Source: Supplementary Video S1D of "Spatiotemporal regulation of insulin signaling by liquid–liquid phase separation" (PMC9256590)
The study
The authors take proteins listed in the insulin signaling pathway, score them with a sequence-based predictor of phase separation, and then test selected ones in living mammalian cells and as purified proteins.

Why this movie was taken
It is one of four example movies, each testing a different candidate protein with a light-controlled system. Here human Cyclin A is fused to green fluorescent protein (GFP) and to the plant Cry2PHR domain, which can self-associate in blue light; the fusion is called optoCyclinA. It is expressed in Cos-7 cells (African green monkey kidney fibroblast-like cells), and the cells are exposed to blue light. Green shows where the fusion protein is; no other marker is shown. Single panel, with no insulin treatment mentioned. Scale bar 10 µm. No clock is printed, and the frame interval and the moment blue light was switched on are not stated. The protein is identified from the video's letter and the file order, as the frames carry no protein label.

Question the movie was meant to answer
How is the green fusion protein distributed in the cell during blue light exposure, and does this distribution change over time?

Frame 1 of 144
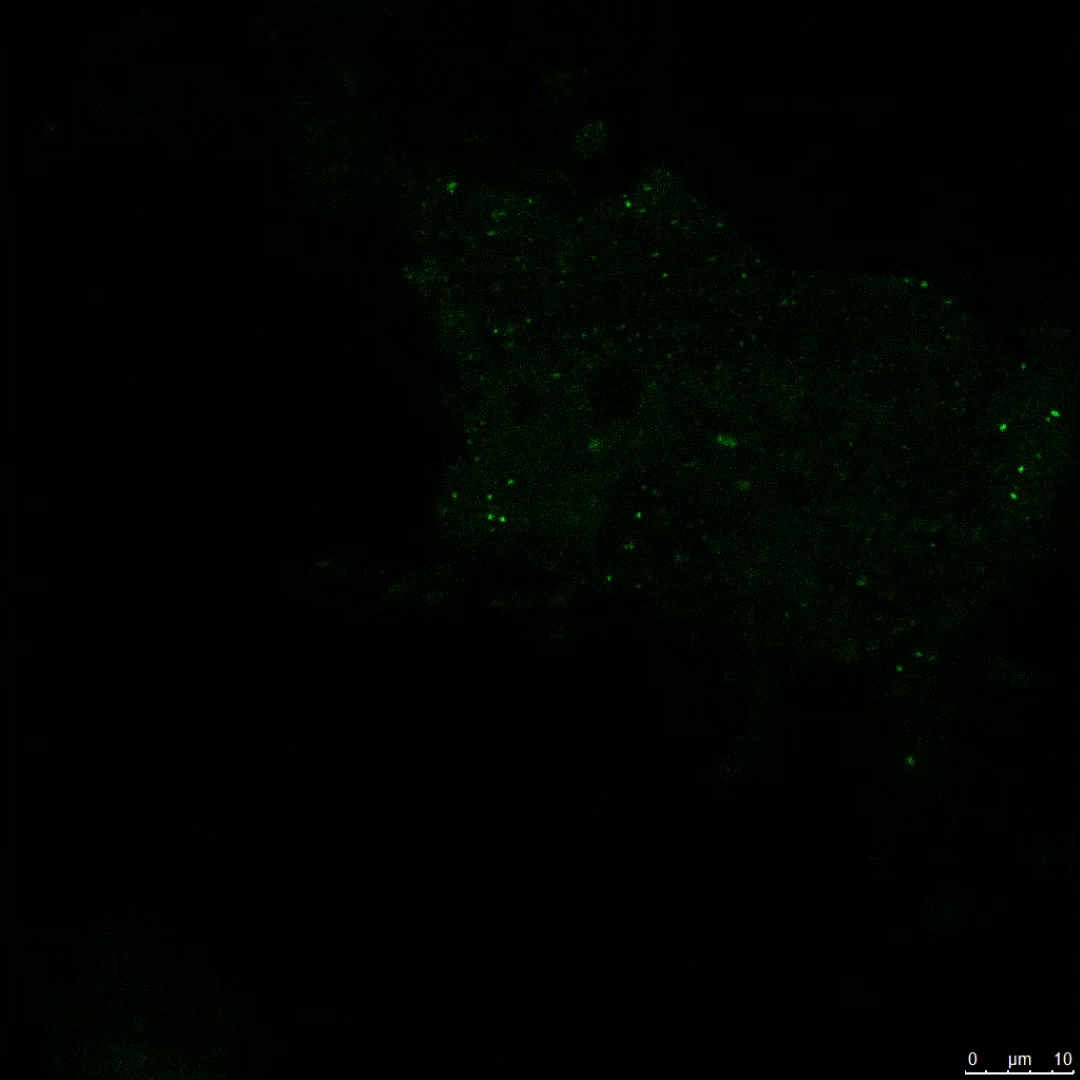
The system is a Cos-7 cell expressing optoCyclinA, in which Cyclin A is joined to GFP and to Cry2PHR, a plant photoreceptor domain. Cyclin A normally binds and activates the kinases CDK2 and CDK1 to drive S phase and entry into mitosis; in other cells it is mostly nuclear but shuttles to the cytoplasm. Blue light excites the flavin in Cry2PHR and promotes its self-association, raising the local valency of the fusion. If Cyclin A adds weak contacts of its own, the molecules could be pushed past a threshold and condense; otherwise they may stay dispersed or form only small oligomers.

At this point most of the cell area holds a faint, dispersed pool of fusion protein, with scattered submicrometre puncta already present in the interior and near the margins, and a few larger, irregular patches. Two rounded areas exclude the protein and could be vacuoles or nucleoli; without a nuclear marker I cannot place the nucleus confidently. The puncta might be clusters formed before the movie, fusion protein held in vesicles, autofluorescent lysosomes, or early light-driven assemblies, since GFP excitation itself activates Cry2. Because the onset of blue light is unstated, this frame is a starting point rather than a proven dark state.

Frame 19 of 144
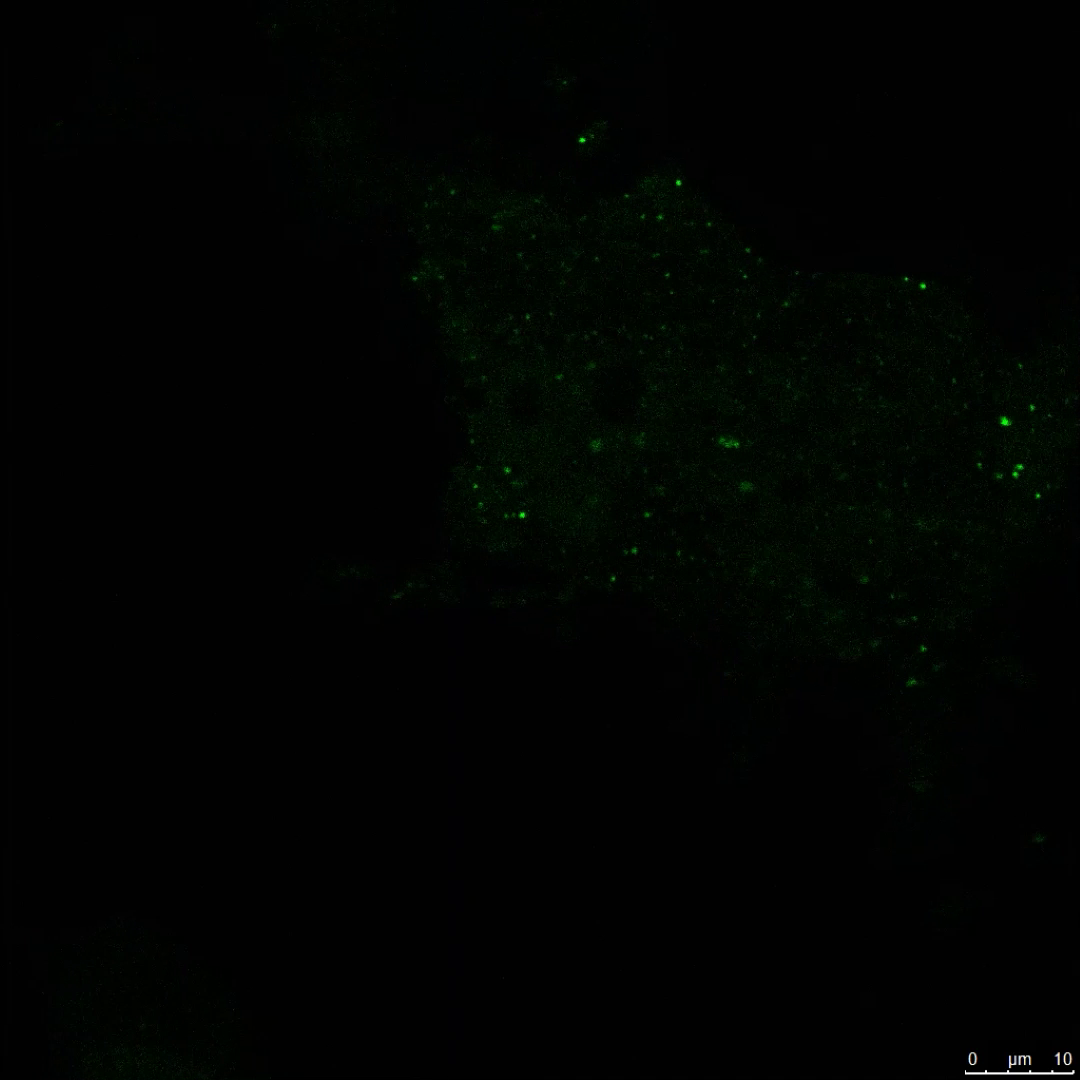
The fusion protein stays mostly dispersed, but small puncta begin to accumulate: those standing clearly above the pool rise from about 95 to 113, mainly in the cell interior. They are faint, nearly stationary and no larger than before, so this looks like new sites becoming occupied rather than old bodies growing. Light-activated Cry2PHR clustering could do this; a slow focus change could too. A few puncta also become individually brighter: one appears in the small, separate patch beyond the upper margin about halfway through the interval and persists, and another, near the far side of the cell, intensifies and stays bright. Local recruitment of the fusion, merging of neighbours or movement into the focal plane could explain these; no merger can be followed from start to finish.

The group in the lower lobe rearranges repeatedly, and its count rises and then falls, so I don't read that region as steady nucleation. By contrast, the larger irregular patches in the interior hardly move, suggesting they are anchored to a structure. The rounded exclusions also persist. The dispersed pool dims by about 10%, which bleaching or transfer into puncta could explain.

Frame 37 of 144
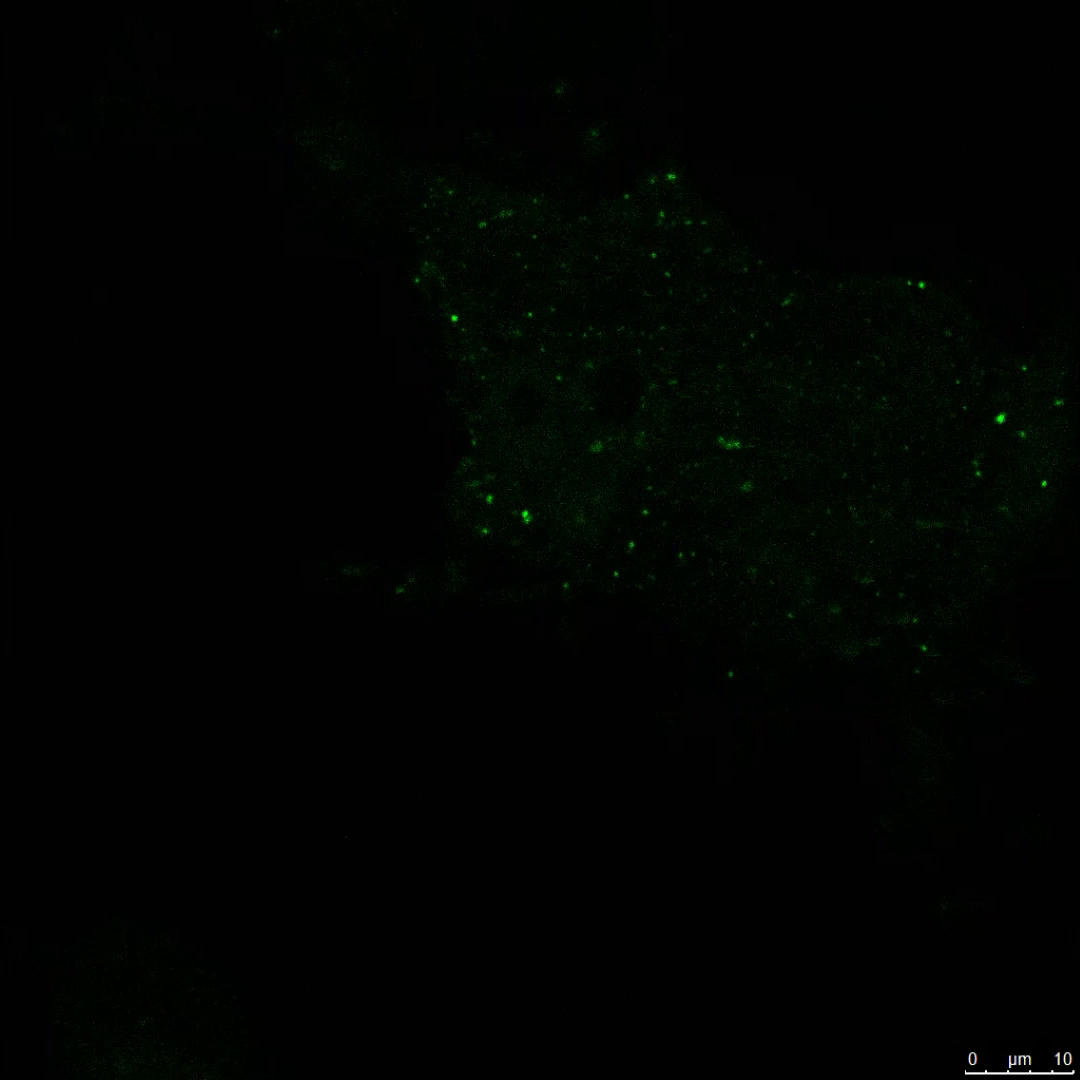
The fusion protein goes on gathering into more small puncta without draining the dispersed pool: the count rises from about 113 to 128, with gains in the interior and along the left margin, while their typical width stays near 0.5 µm. That is a gradual, many-site increase, compatible with slow light-driven clustering, though slow refocusing is not excluded. Individual bodies gain or lose signal on top of it. The clearest gain is at the left margin, where a punctum appears about midway through the interval and brightens almost in place. Light-activated Cry2PHR fusion may be accumulating at a fixed site there, although docking of a vesicle or movement into focus could look the same.

Conversely, the bright punctum in the small separate patch fades early and does not return, so its persistence, noted before, was only temporary. It may have dispersed or left the focal plane.

In the lower lobe, many small puncta become visible and then give way to a few larger, brighter ones. Coalescence or clustering is plausible, but no fusion can be traced. The far-side bright punctum and interior patches remain.

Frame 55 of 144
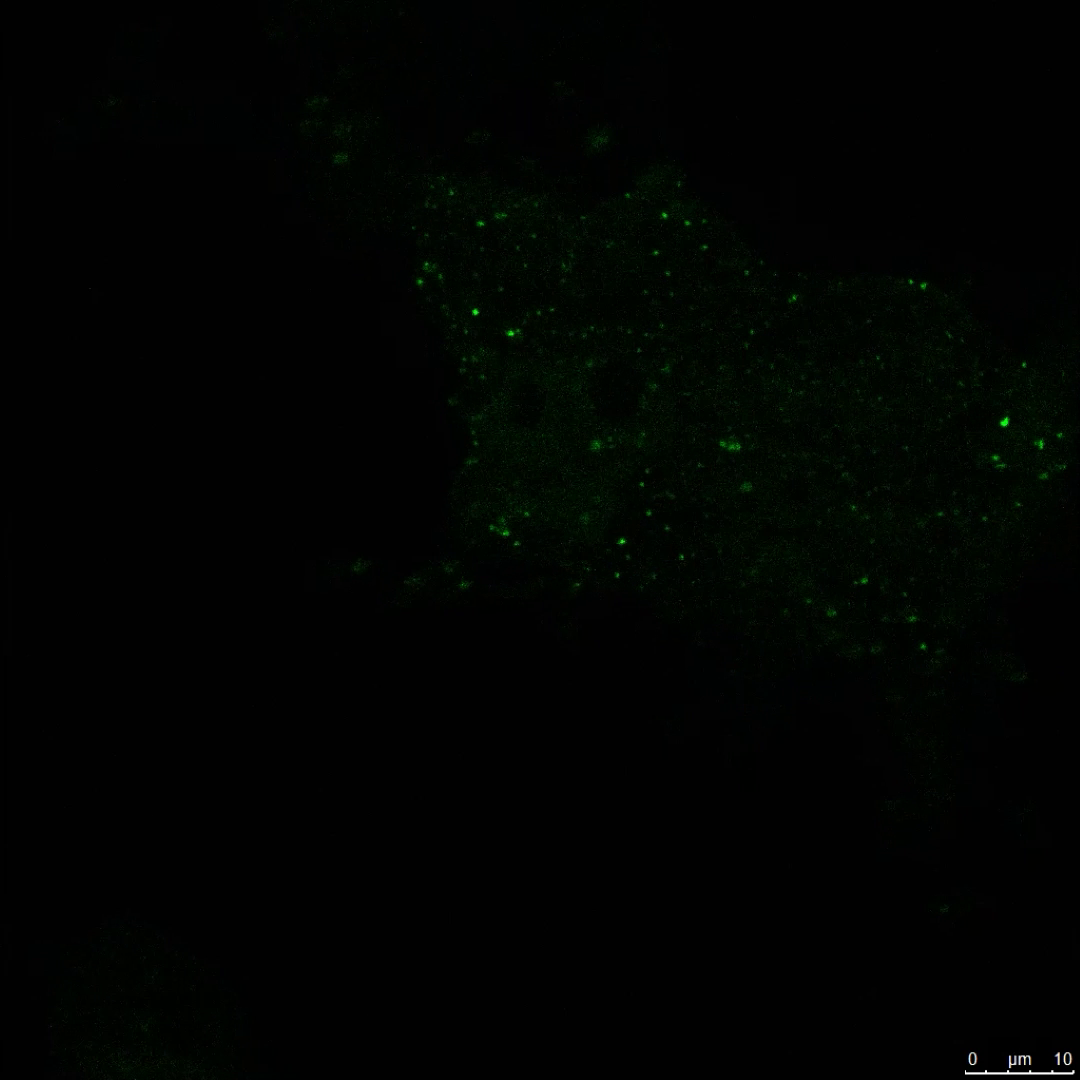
The fusion protein keeps redistributing among local bodies while the number of small puncta creeps up again, from about 128 to 144, with the dispersed pool essentially unchanged. Near the left margin, a faint, irregular patch brightens around mid-interval, briefly shows two bright spots, and ends as one compact punctum. Light-activated Cry2PHR clusters could be coalescing there, but a vesicle rotating or moving into focus would look similar. The neighbouring punctum travels roughly 2 µm inward, dimming and then recovering on the way, so it is not fixed in place as I suggested earlier. Its displacement fits transport or constrained diffusion of a small body.

The bright bodies in the lower lobe merge and split in appearance, dwindle to one main spot, then give way to several dim fragments. That weakens the case for lasting coalescence there, though loss of focus is possible.

The interior patches and far-side punctum persist. The conspicuous bodies near the margins therefore show turnover and movement, while the smaller puncta increase in number rather than in size.

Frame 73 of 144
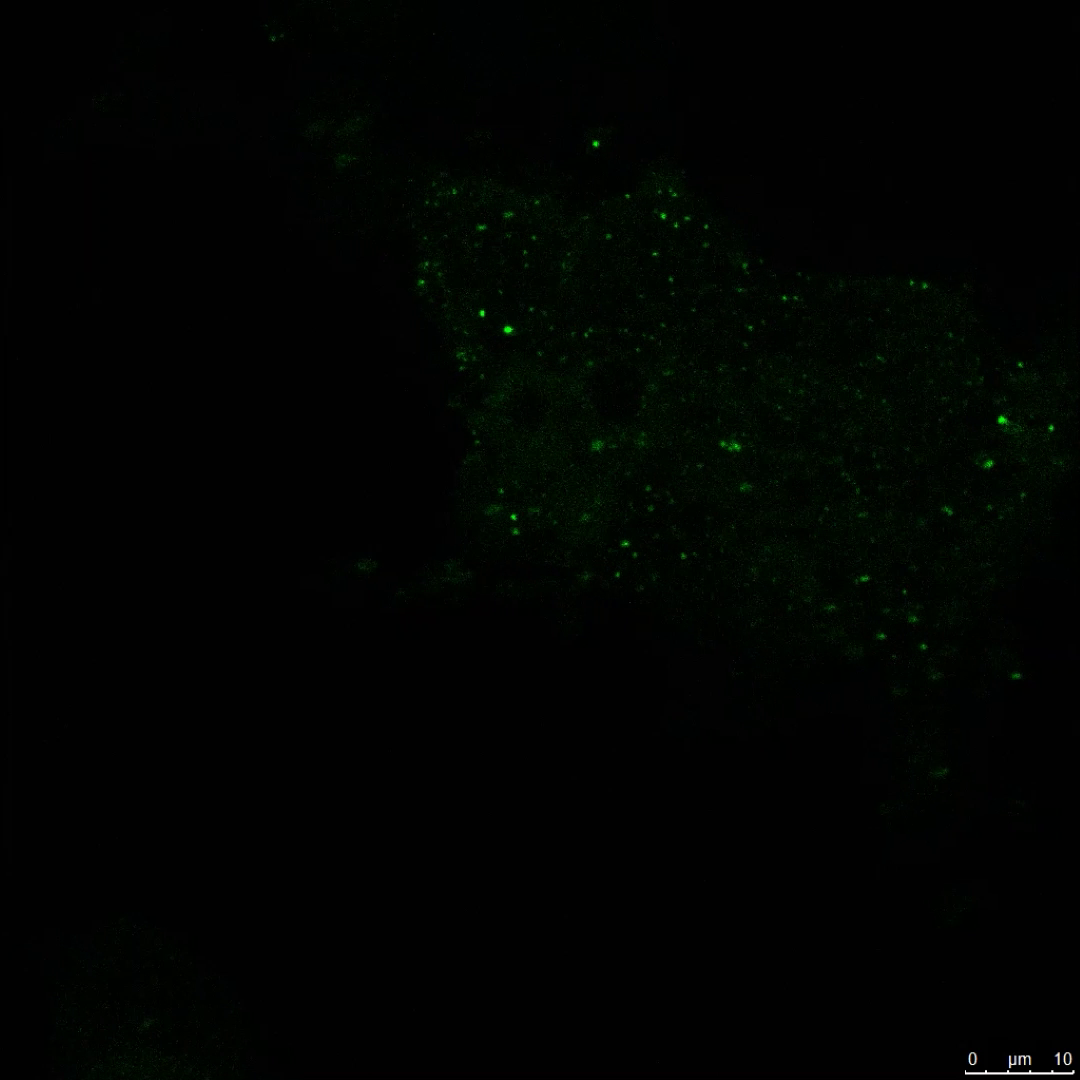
The fusion protein continues to move between diffuse and compact states locally, and the cell as a whole is drifting toward more puncta: about 152 now stand clear of the pool, against about 95 at the start, and the interior has more than doubled its number. Their typical width and height above the pool are unchanged, so the gain is in sites, not in large condensates. In the small separate patch beyond the upper margin, a diffuse haze is replaced early by one bright, compact punctum, which then stays nearly in place. I said earlier that this punctum did not return; it, or another body at the same site, now has. Reversible clustering of light-activated Cry2PHR could do this, but a vesicle re-entering focus fits equally well.

The irregular body near the left margin elongates, briefly looks double, and ends round and bright. That could be a condensate relaxing or two vesicles that overlap; it and its neighbour draw closer, from nearly 4 to under 3 µm, without fusing. In the lower lobe, puncta brighten, regroup and thin to two spots, again without lasting growth.

The far-side punctum, interior patches and exclusions persist, and the dispersed pool is not visibly drained, so most of the fusion remains outside these bodies.

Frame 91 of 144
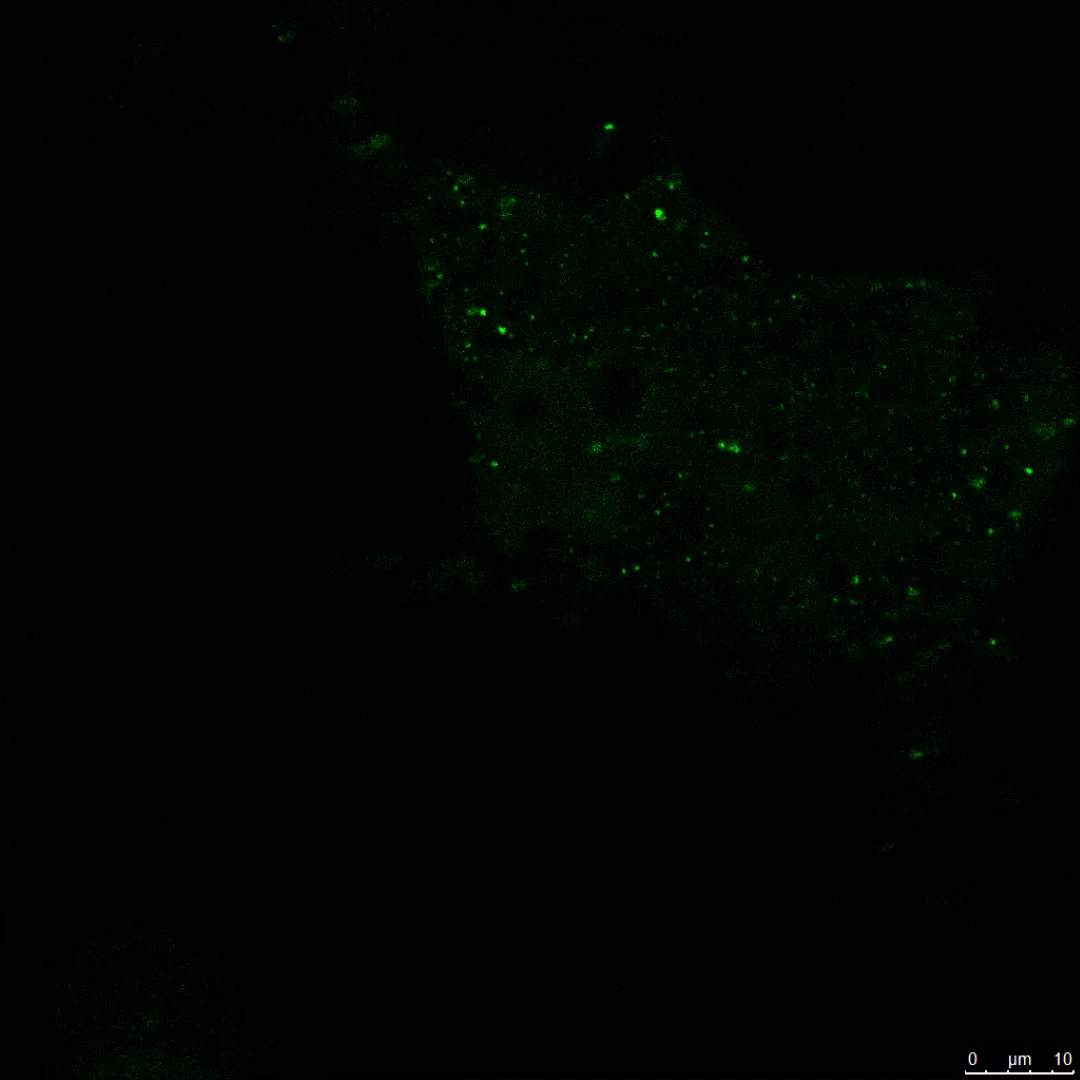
The fusion protein's peripheral bodies first gather and brighten, then change abruptly late in the interval, while most of the cell keeps its dispersed pool. At the far side, the long-lived bright punctum gains a neighbour. The two stay distinct as others below them brighten, and later lie closer together, which fits clustering of light-activated assemblies or of vesicles carrying the fusion.

By the end that group is gone, leaving scattered, dimmer spots, so the far-side punctum I called persistent was not permanent. In the same single step, the bright spots by the lower-left margin vanish, a bright punctum near the upper margin becomes larger as its smaller companions disappear, and bodies in the thin outlying regions shift by about 2–3 µm. The dispersed pool brightens by about a tenth, and a separate, faint neighbouring cell by about a fifth. A change shared by two cells points to a focus step or recording gap more than to simultaneous dissolution and fusion.

The interior patches and exclusions hold their positions, arguing against whole-field drift and supporting anchorage. The number of small puncta is nearly unchanged across the interval, so their earlier rise pauses here without reversing.

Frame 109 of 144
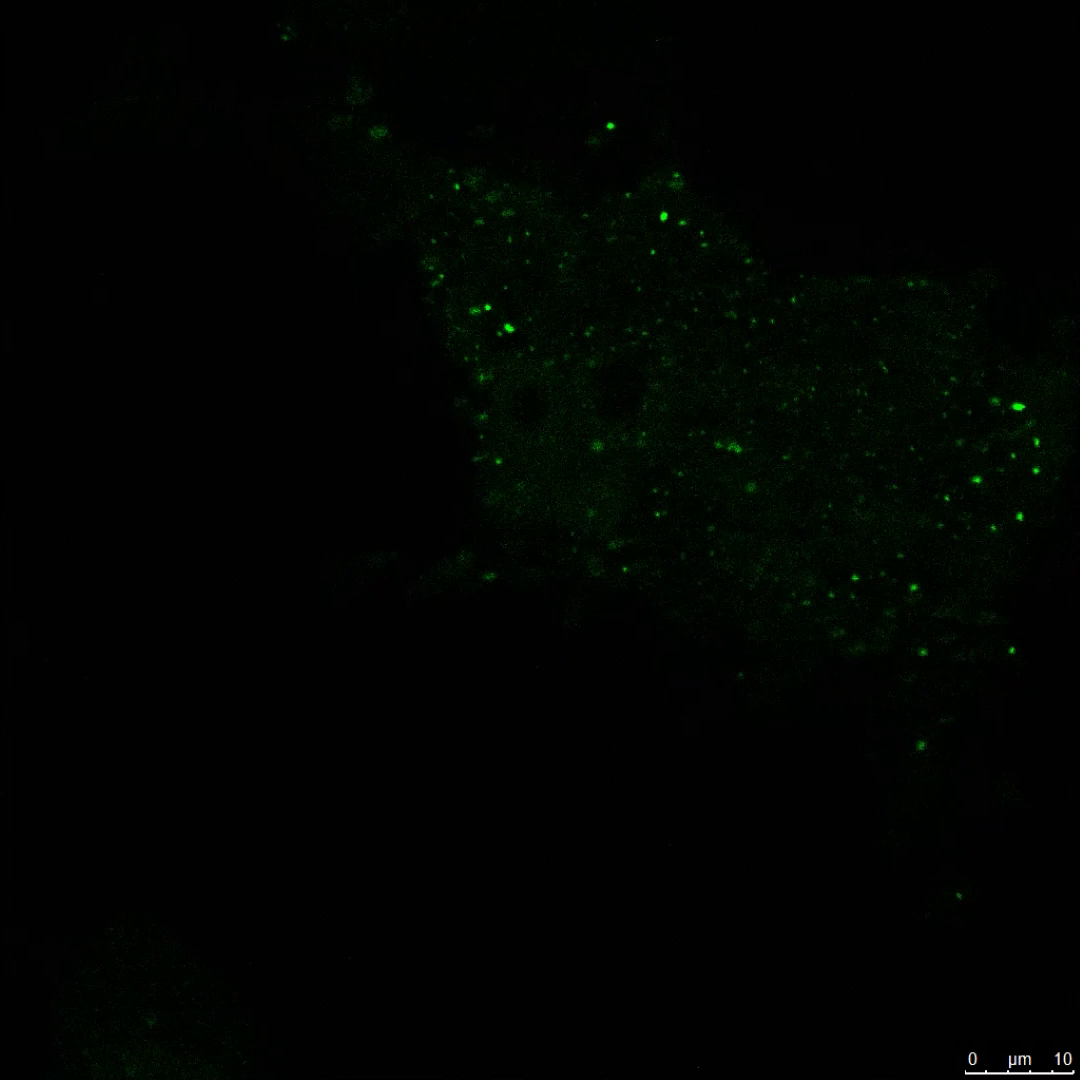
The fusion protein becomes more concentrated in bodies at the far margin, and small puncta elsewhere increase slightly, from about 148 to 164, while the cell keeps its dispersed pool. Early on, a hazy patch at the far margin sharpens into one bright body that travels about 3–4 µm inward along the margin. It stalls by mid-interval, then brightens and broadens almost in place. That stepwise behaviour suggests a vesicle, or an assembly attached to one, being transported and then tethered, with light-activated Cry2PHR perhaps adding more fusion once it stops; drift into focus could also explain the brightening.

Late in the interval several neighbouring bodies also become brighter and more compact without fusing. The group I described as gone may therefore have reformed or come back into focus. Because they brighten together, a regional focus change is hard to exclude.

By contrast, the large upper-margin punctum and the pair near the left margin persist with small shifts, and the interior patches stay put. The dispersed pool shows no clear depletion, so local enrichment at the margin sits on top of a slow gain in small puncta, without large condensates forming across the cell.

